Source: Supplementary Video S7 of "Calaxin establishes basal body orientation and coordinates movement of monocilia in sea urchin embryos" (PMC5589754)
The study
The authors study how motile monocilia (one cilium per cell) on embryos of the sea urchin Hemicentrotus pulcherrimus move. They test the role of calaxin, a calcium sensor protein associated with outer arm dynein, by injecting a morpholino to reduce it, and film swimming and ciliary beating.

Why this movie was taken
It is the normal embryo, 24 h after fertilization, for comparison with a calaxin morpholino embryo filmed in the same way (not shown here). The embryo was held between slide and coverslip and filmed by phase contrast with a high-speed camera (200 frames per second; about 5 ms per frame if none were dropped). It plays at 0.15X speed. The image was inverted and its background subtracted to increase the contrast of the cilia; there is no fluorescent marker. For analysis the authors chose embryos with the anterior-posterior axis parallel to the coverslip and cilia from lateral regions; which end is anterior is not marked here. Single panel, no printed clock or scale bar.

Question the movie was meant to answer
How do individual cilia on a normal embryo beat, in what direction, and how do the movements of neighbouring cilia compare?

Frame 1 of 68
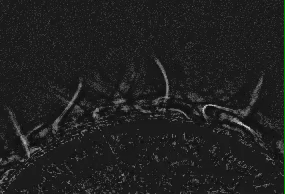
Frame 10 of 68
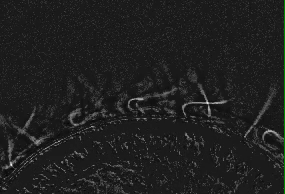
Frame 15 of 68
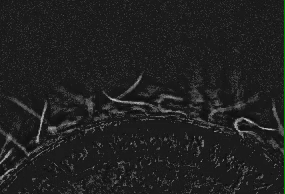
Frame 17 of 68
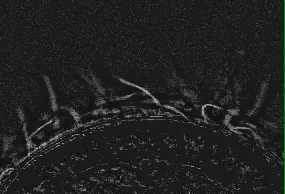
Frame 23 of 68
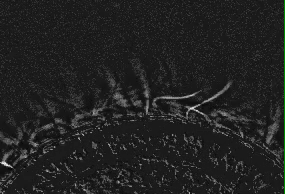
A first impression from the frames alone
The pair seems to lock by mutual adjustment: one cilium speeds up, the other slows, and they settle at a shared period with near-zero lag. Estimated passages through vertical are about frames 1.5, 19.5, 36.3, 51.8 and 67.5 for the farther cilium, and 6.3, 20.7, 36, 52 and 67.5 for the nearer. The farther one's interval shortens from about 18 to 15.5 frames, while the nearer one's lengthens from about 14.5 to 15.5-16. The lag shrinks from about 5 frames to 1 and then stays within a frame of zero for three beats. Two independent oscillators keeping their first-cycle periods would have passed through zero and separated by several frames by the next beat. The notes gave similar beats meeting by chance as an alternative; convergence from both sides followed by holding favours entrainment over that, though one pair over four beats is little evidence. Flow or direct shaft contact could mediate it.

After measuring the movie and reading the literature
Two neighbouring cilia briefly beat in step
On one normal sea urchin embryo, one of four pairs of cilia that could be timed came from about a quarter beat apart to nearly in step and stayed so for three more beats, but this is too little to tell true mutual locking from irregular beats that happen to coincide.

Each ectodermal cell of a swimming sea urchin embryo carries one cilium. Neighbours sit close enough that one cilium's stroke might push on the next, yet how they keep time is little measured. What cannot be tested comes first: 68 frames hold about four beats, no cilium was filmed alone, and no other movie gave a usable pair. So the cause of what follows is open.

The sight itself is real. I measured when each power stroke crossed a fixed place at two heights above the surface. The upstream cilium's beats last 18.1, 16.7, 15.1 and 16.1 frames, its neighbour's 14.4, 15.5, 15.9 and 15.6. The lag falls from 4.8 frames to 1.1 in a single beat, then stays at -0.1, 0.8 and 0.3. Both heights agree and no frames jump.

This happened in one of four pairs I could time. The next cilium downstream slides past, its lag growing from 4.7 to 11.4 frames. Another pair held steady within 0.9 frame for three beats and then slipped by three, and a fourth jumped between two steady levels. Short steady stretches are therefore not special to the chosen pair. Its upstream cilium also overshoots rather than settling smoothly.

The reader compared the pair with two cilia that keep their first period, but periods here wander by about one frame per beat. With that wander, independent cilia would repeat the full story in 0.2-1.2% of pairs chosen in advance, a looser plateau in 0.5-4%, and, once together, would stay so for two more beats in 3-29%. This pair was picked after looking.

Coupling remains plausible, at a little under even odds. By the scale bar of Fig. 3C the bases are roughly 8 um apart, under half a cilium length (inference), and Volvox flagella lock through fluid at such spacing. The same argument would predict some hold on the downstream neighbour, which is not seen. Shafts overlap in projection at frames 17-20, so contact is possible, though their sharpness suggests different depths.

The paper shows this pair: Fig. 3C matches frames 17 to 25, with arrowheads on both cilia, as an example of coordinated beating. I found no lag or phase data in its text or supplement. Locking with slips is known in algae and local synchrony in zebrafish; six searches found no pair measurement in echinoderm embryos. The decisive test is hundreds of beats from near and far pairs, looking for plateaus and slips.

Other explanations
1. Chance meeting of two irregular oscillators with similar mean periods (about 45%). For: within-cilium SD 1.05 frames; non-monotonic A; A-E steady for three beats then lost; C drifts; irregular cycles in the 14 h movie (interval CV 5-15% in three cleaner traces, others contaminated). Against: three near-zero lags in a row and opposite first changes. The reader's null, that uncoupled cilia keep their first-cycle periods, is not fair, because periods wander.
2. Shaft contact rather than flow (about 15%, part of the coupling account). For: shafts overlap in projection at frames 17-20 as the lag collapses. Against: different sharpness suggests different depths; overlap in projection is not contact.
3. Common drive such as shared flow (about 5%). Against: C lengthens to 19.0 while A shortens to 15.1.
4. Tracking swap or dropped frames (about 3%). Against: the two heights agree and there are no jumps.

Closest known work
Nearest: PMC4113993 (Brumley 2014, passages opened): separate Volvox cells whose flagella differ in frequency lock through fluid alone when closer than about one length, with slips at intermediate spacing. Same: close pair, approach to near-zero lag. Differs: up to thousands of beats, isolated periods known, no embryo surface. What is left as new is only a possible example between monocilia on an echinoderm embryo.
PMC3973360 (Wan 2014, passages opened): Chlamydomonas flagella lock, slip and regain synchrony. Differs: one cell, possible basal links.
PMC9940908 (Ringers 2023, passages opened): zebrafish cilia synchronise only locally. Differs: multiciliated carpets, spectral analysis.
PMC4528573 (Volvox metachronal waves with phase defects): not opened, abstract listing only.
PMC8151597 (H. pulcherrimus larvae): opened for words, only a citation matched.
No lag measurement for paired echinoderm embryo cilia was found in six searches; these match titles and abstracts of open papers only.

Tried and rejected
- Dropped or repeated frames: rejected.
- Identity swap: unlikely; streaks at two heights give lags within 0.1 frame.
- Embryo-wide period change: unlikely; C lengthens as A shortens.
- Steady approach from both sides: weakened; A overshoots to 15.1, then 16.1.
- Repetition in S4 and S3: kymographs made, but automatic picking gave empty or merged intervals for several cilia, so no pair statistic is claimed. In S8 pair lags could not be read.
- All-pairs surrogate test: only 4 pairs timed, too few for a statistic.

